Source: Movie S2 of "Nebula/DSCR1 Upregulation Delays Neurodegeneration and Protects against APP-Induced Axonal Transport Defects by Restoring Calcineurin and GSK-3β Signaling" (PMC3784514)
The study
The authors use Drosophila to ask how Nebula, the fly homolog of the human calcineurin inhibitor DSCR1, interacts with the human amyloid precursor protein (APP) when one or both are overexpressed in neurons. They examine neurons and axonal transport, partly by live imaging of dissected third-instar larvae.

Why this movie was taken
It is part of the live imaging of mitochondria in motor axons. Mitochondria carry mito-GFP (green), expressed in neurons. Three segmental nerves, each from a different genotype, are stacked and labelled: control (top), APP overexpression ("APP OE", middle), and APP plus nebula overexpression ("APP+Nla OE", bottom). Larvae were dissected, bathed in HL-3 solution and imaged on a confocal microscope with a 63x lens. Frames are 5 s apart for about 5 min; the printed clock runs from 0 to 295 s. No scale bar is visible in the frames supplied, and which end of each nerve faces the cell bodies is not stated.

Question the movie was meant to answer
How do mitochondria in the nerve behave over 5 min in each genotype, and do the three genotypes differ?

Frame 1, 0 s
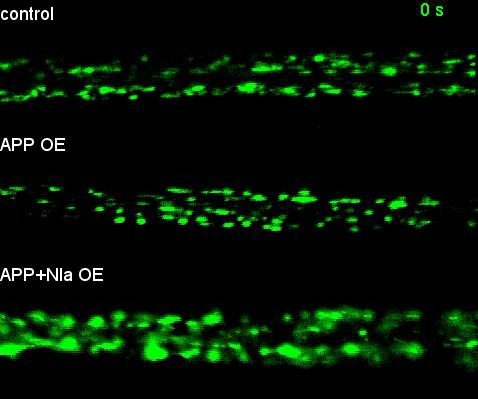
Each segmental nerve is a bundle of long axons wrapped in glia, linking the larval nerve cord to the body-wall muscles. Only the neurons express mito-GFP, so the signal shows mitochondria while the axons and glia around them stay dark. In fly axons, microtubules point their plus ends away from the cell body. Kinesin-1, coupled through Milton and Miro, carries mitochondria outward and dynein brings them back, while many others stay parked to supply ATP and buffer calcium. The experiment asks whether excess APP disturbs this traffic and whether adding Nebula, a calcineurin inhibitor, changes the outcome, perhaps through phosphorylation of the transport machinery.

At time zero every nerve holds mitochondria along its length. The control axons contain many short rods and larger clusters stretched along the nerve, mostly in two tracks with few between. The APP nerve has smaller, more separate mitochondria, sparse toward both ends, which could mean poorer supply or simply axons leaving the focal plane. The APP+Nebula nerve carries large, bright, crowded clumps, possibly accumulated mitochondria, but its haze suggests that focus or brightness also inflates them. A single frame cannot separate moving from parked mitochondria, so transport remains untested.

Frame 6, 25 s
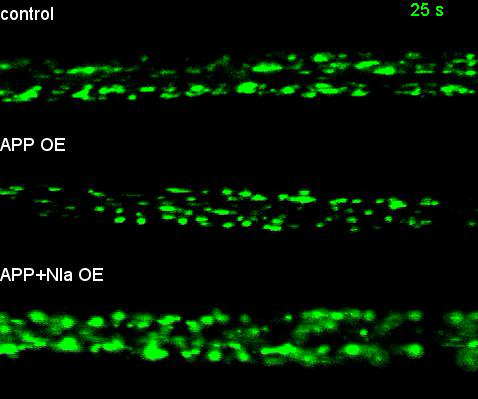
Within 25 s the control axons show at least one mitochondrial group travelling while most of its neighbours stay put. In the upper track, a loose group draws into a compact rod and advances steadily along the nerve until it lies against a large cluster that hardly moves. Sustained movement in one direction over several frames fits motor-driven transport along microtubules, but without knowing which end faces the cell bodies, kinesin and dynein cannot be told apart. The meeting may be overlap in neighbouring axons, not fusion.

The APP axons keep nearly every mitochondrion in place, with one exception. Along one edge a body stretches out from about 15 s, and by 25 s a spot stands apart from it, about 5% of the imaged length farther on, so motors can engage here too. A nearby streak breaks into separate spots. The rest are parked, as many are in healthy axons.

In the APP+Nebula nerve, one clump separates into smaller bodies and a long streak breaks up, while the largest clumps stay anchored. Some of this could be transport, but the changing haze suggests that focus contributes. The interval is too short to rank the genotypes.

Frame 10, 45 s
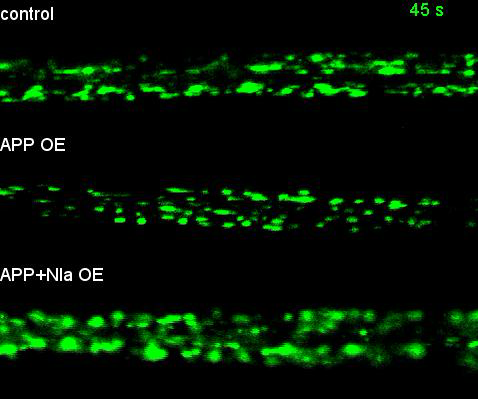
The control axons keep a small moving population going beside a mostly parked one. The rod that had reached the large cluster slides along it, quickly at first and then more slowly, until its material lies over the cluster and spans both ends. It remains distinguishable, which favours overlap on neighbouring tracks or axons over fusion. Fainter mitochondria trail behind, and in the other track one cluster stretches toward its neighbour until the two look continuous. Motors probably pull on some members of a group while others stay anchored, though overlapping axons could mimic this.

The APP axons move very few mitochondria, but in both directions. The spot shed earlier reaches its neighbour by about 35 s, while farther along the same edge another mitochondrion comes off a large cluster the opposite way and closes on the next body. Nearly all others hold position, so motility is low but not absent.

In the APP+Nebula nerve, the two halves of the divided clump part company. One probably joins the clump behind it by 30 s; the other, though blurred, advances frame by frame across the mid-nerve until 45 s while its neighbours stay. Refocusing would not carry one body steadily in one direction, so this is probably transport. One run cannot show rescue by Nebula.

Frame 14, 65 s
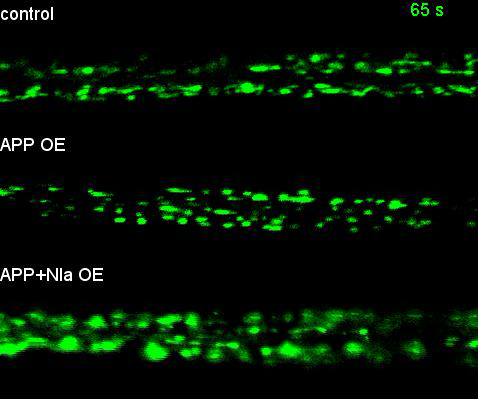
The control axons now show mitochondria travelling in opposite directions. The upper-track rod that lay over the large cluster slides out past it and stretches into a thin strand, leaving the cluster behind. This confirms a pass on a neighbouring track or axon, not fusion. Nearer the same end of the nerve, another strand advances the same way until it meets a parked body. Between the two tracks, one small faint mitochondrion creeps the opposite way. In the lower track, a faint strand reaches back across a gap toward a parked cluster at 60 s but has not moved there for good. Kinesin and dynein are probably both at work, though which drives which is unknown. The late overall thinning of the clusters is probably focus.

The APP axons continue both of their slow runs. The mitochondrion that had closed on a parked body comes out beyond it by 65 s, still heading the same way, while the mover going the opposite way lengthens the rod it joined. One streak shortens into a rod; nearly everything else is still.

In the APP+Nebula nerve, the blurred traveller covers a little more ground and comes to rest beside a sharp parked spot by about 60 s. A streak splits into two bodies, the large clumps stay and haze grows at one end. Transport therefore occurs here, but rescue remains unproven.

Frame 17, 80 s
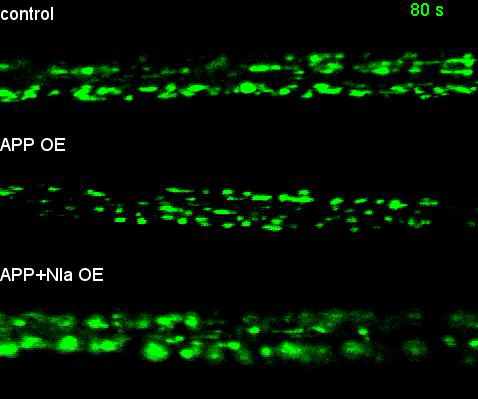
The control axons keep delivering mitochondria along the nerve. In the lower track, a strand pulls off a parked cluster, which keeps its place and becomes more compact, and travels steadily over successive frames until it comes up to bodies farther along. Motors have probably engaged one member of a mixed group while its neighbours stayed anchored. In the upper track, the thin strand that emerged past the large cluster travels on the same way and draws up alongside bodies near the end of the nerve, where overlap again cannot be told from docking. The small body between the tracks goes on creeping the opposite way.

The APP axons advance their two travellers by one short step each. One closes up to the next parked body, so the pair looks like a short rod; the other draws its rod out toward the next cluster in the opposite direction. Both move from one parked neighbour to the next, and nearly everything else is fixed, so motility is low and stepwise rather than absent.

In the APP+Nebula nerve, thin strands become clearer between the anchored clumps, and a pair of spots near one end becomes one compact body. These may be moving mitochondria, but nearby bodies dim as focus shifts, so no new run is certain in these 15 s.

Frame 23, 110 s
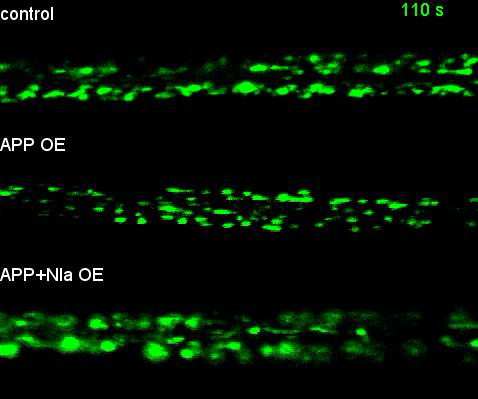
The control axons keep sending mitochondria along the nerve. At the end from which most traffic comes, a bright lower-track rod enters, merges by eye with a parked cluster near 90 s, and by 110 s a rod stands clear on the cluster's far side. It has either passed the cluster on another track or been exchanged for a member of it. At the opposite end, bodies shift into a group farther along, leaving only faint pieces behind, and above them a diagonal strand draws away from a parked cluster the same way. The cluster's core stays.

The APP axons complete two slow runs in opposite directions. One mitochondrion reaches the next large cluster by about 90 s. The other separates from the body it had joined and abuts a parked rod by 110 s, some 12% of the imaged length from where it stood at 20 s. In the sparse half a faint streak draws out of a parked group, and a new body enters at the far end. Some motors therefore engage, but most mitochondria remain parked.

In the APP+Nebula nerve, a thin mid-nerve strand advances toward a bright parked spot, and a long thin one enters from the sparse end from about 100 s. The big clumps stay anchored. Motion here is slow, and the shifting haze hides much of it.

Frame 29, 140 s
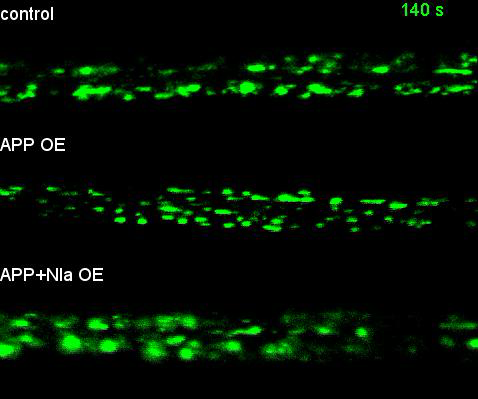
The control axons bring another mitochondrion up to its neighbours. The lower-track rod that came out beyond the parked cluster advances over about 25 s in the prevailing direction and joins the next bodies in one long cluster, leaving its old site almost empty. Such steady motion fits motor-driven transport, but whether the rod docks, fuses or lies in a neighbouring axon is unresolved. Most large clusters stay parked.

The APP axons now show a clear run. The mitochondrion that entered at the far end travels inward across an otherwise empty stretch, covering about 7% of the imaged length between 115 and 140 s, and comes up to the next group. In the sparse half the faint streak drifts on the same way. Elsewhere, two small bodies close the gap between them by about 130 s and persist as one rod, while a neighbouring rod shortens with one end almost fixed; fusion, contraction and overlap are all possible. Most others stay parked.

In the APP+Nebula nerve, the thin mid-nerve strand reaches the bright parked spot and lies against it by 140 s. Between two large clumps a faint body bridges the gap near 125 s and has reached the second clump by 135-140 s. The clumps themselves do not move, so small mitochondria probably travel past them while haze dims with focus.

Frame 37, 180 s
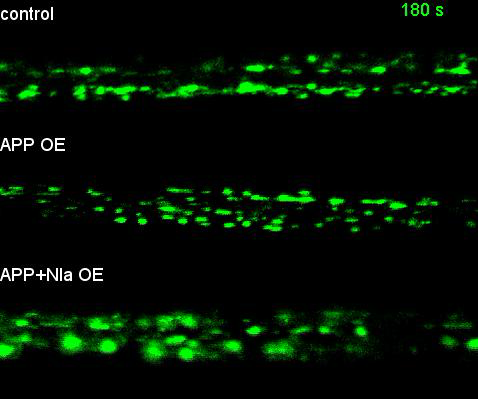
The control axons mobilise mitochondria from several parked clusters at once, mostly in one direction. In the lower track, a body has separated from a large cluster by 155 s. It then lengthens until its leading end reaches the next rod by about 175 s, while a remnant holds the old site. Farther along, a compact cluster pushes out an extension that meets its neighbour, and a thin strand spans a formerly sparse gap by 180 s. Nearer the other end, one small body moves the opposite way and then slows. Overlapping axons could make some bridges look continuous.

The APP axons keep almost every mitochondrion in place, yet their inward traveller continues. It passes through a group near 150 s, comes out beyond it and reaches the next large cluster by about 175 s, 17% of the imaged length in an hour-glass-slow 60 s since leaving the end.

The APP+Nebula nerve shows plain transport. From 160 s a small body leaves a streak near the sparse end and crosses dark space, covering about 14% of the imaged length by 180 s. In mid-nerve, a tapering streak draws away from the bright spot the same way, while a faint body slips past the large clumps in the opposite direction. Focus cannot produce opposed runs, so both motors are probably active, though the large clumps stay fixed.

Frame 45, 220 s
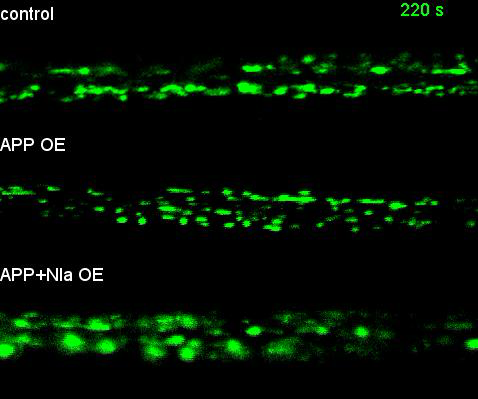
The control axons complete a delivery that earlier frames only hinted at. In the lower track, a rod leaves the group near its old site and advances steadily along the nerve in the prevailing direction until, by 220 s, it lies against the next large cluster, which barely moves. Such persistent progress fits motor-driven transport, though contact does not prove fusion. Ahead of that cluster, the thin bridging strand resolves into a separate rod. The extension on the compact cluster beyond pulls clear by about 195 s and persists as its own body, favouring departure or overlap over a lasting anchored stretch.

The APP axons keep nearly all mitochondria parked. Their inward traveller rests against a cluster until about 200 s, then moves a short step onward by 210 s. The faint streak in the sparse half reaches the group at that end, and one compact body spreads into separate pieces.

The APP+Nebula nerve sends out another traveller. An isolated clump near the sparse end fades after 200 s because much of it leaves: a diffuse body moves off across dark space and covers about 12% of the imaged length by 220 s. The earlier fast body reaches a mid-nerve spot by 190 s, and another runs the same way past the large clumps until 210 s, while a faint one goes the opposite way. Motility is therefore real here, although the largest clumps never shift.

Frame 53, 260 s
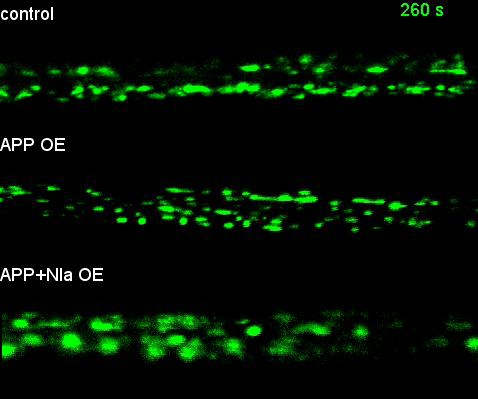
The control axons loosen parked clusters and rearrange their members. In the lower track, a long cluster breaks into separate bodies by 260 s, while mitochondria spread through the sparser stretch beyond it in the prevailing direction. Farther along, a compact cluster holds its shape until about 245 s, then joins the body behind it in one long array by 255-260 s. Approach, stretching or overlap could make that bridge. Beyond, scattered small bodies gather into a denser rod, so mobilised mitochondria may pause again quickly.

The APP axons send members of one group both ways. Along one edge, a small body crosses a gap and joins the rod on one side by about 240 s, while another goes the opposite way and is continuous with the next rod by 255 s. A nearby chain closes up likewise. Motors can engage, but moves are short and most mitochondria remain parked.

In the APP+Nebula nerve, the body that left the isolated clump passes a parked spot by 230 s, pauses, then moves on; as it arrives, a mid-nerve streak lengthens and brightens while the diffuse patch it came from shrinks. A small body glides past sharp spots until about 255 s, a streak among the clumps at the other end shifts the same way, and a new body sets out from the sparse end. The largest clumps stay.

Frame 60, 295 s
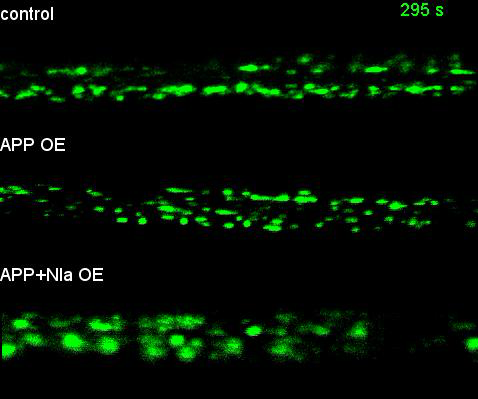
The control axons keep loosening parked clusters to the end. In the lower track, a compact body stretches by about 270 s toward the end that received most earlier traffic. It leaves fainter pieces at its old site, while a separate body appears just beyond, so part of it probably departed. Nearer the middle, a rod separates between two large clusters by 295 s, though which one shed it is unclear. In the upper track, a rod shifts the prevailing way.

The APP axons undo recent contacts. Along one edge, a chain reopens by 265 s and a rod resolves into two bodies by 280 s; both gaps persist. This favours temporary docking or overlap over stable fusion, and most mitochondria still stay parked.

The APP+Nebula nerve finishes several runs. The body from the sparse end reaches a parked spot by about 285 s, the shifting streak among the clumps at the other end slows by 270 s, and a mid-nerve streak sheds a piece that moves on until 295 s. The largest clumps never move. Over 5 min, control axons move the most material, APP axons have only a few slow runs, and APP+Nebula axons make repeated, partly faster runs between immobile clumps. That points toward more motility with Nebula, but one blurred nerve cannot establish rescue.

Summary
Motor axons supply their long processes by moving some mitochondria along microtubules while parking others for local ATP supply and calcium buffering. Mito-GFP shows both populations in control axons. A rod passes over a parked cluster and emerges as a thin strand by 65 s. Other mitochondria leave or join clusters around 80-140 and 155-220 s. About twice as much motion runs one way as the other, with a few small bodies creeping back (40-100 and 155-175 s). The whole nerve drifts slowly against the main traffic, too slowly to explain it. Nerve orientation is unknown, so kinesin and dynein cannot be assigned.

APP-overexpressing axons hold most mitochondria at the same sites from 0 to 295 s. A few travel slowly, in both directions and with pauses: two along one edge until about 90-110 s, and one that covers 17% of the imaged length between 115 and 175 s.

APP+Nebula axons keep their large clumps anchored, but small bodies run between them in both directions, most clearly at 25-60, 160-190, 200-230 and 230-285 s. The fastest cover about a fifth of the imaged length in 30 s.

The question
The movie answers partly. Control axons combine parked mitochondria with many runs. APP axons show mostly parked mitochondria and a handful of slow runs; comparing 0, 110 and 295 s shows how many stay put. Control and APP therefore differ visibly in this pair of nerves.

APP+Nebula differs from APP: bodies crossing dark space at 160-180 and 200-220 s cannot be focus changes, and such runs are more frequent and faster than in the APP nerve, if the panels share a scale. This fits better motility when Nebula is added. It does not prove rescue: one nerve per genotype is shown, crowding and haze hide an unknown share of movement, and calcineurin activity is not reported.

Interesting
1. Control clusters shed and receive mitochondria while their cores stay. They may be exchange sites between anchored and motor-bound states. In single labelled larval motor axons, stationary mitochondria do fuse with and divide from passing ones (PMC4705540). Confidence here is moderate, because axons overlap. Photoactivating one cluster in a single labelled axon would test this.

2. APP axons contain smaller, more separate mitochondria than control, while APP+Nebula axons contain large round clumps that never move and small bodies that do. Calcineurin can promote fission by dephosphorylating Drp1 in mammalian cells (PMC2683574), so altered signalling might change mitochondrial size as well as transport. Confidence is low, since focus and brightness differ. Matched three-dimensional imaging or electron microscopy, plus Drp1 manipulation, would test it.

3. APP travellers pause at parked bodies, and some contacts later open: a rod formed along one edge by 130 s is two bodies from about 280 s. This could be brief docking, fusion followed by division, or overlap. Confidence is moderate that the contact is temporary, low about its cause. Photoconverting one partner would show whether matrix contents mix.

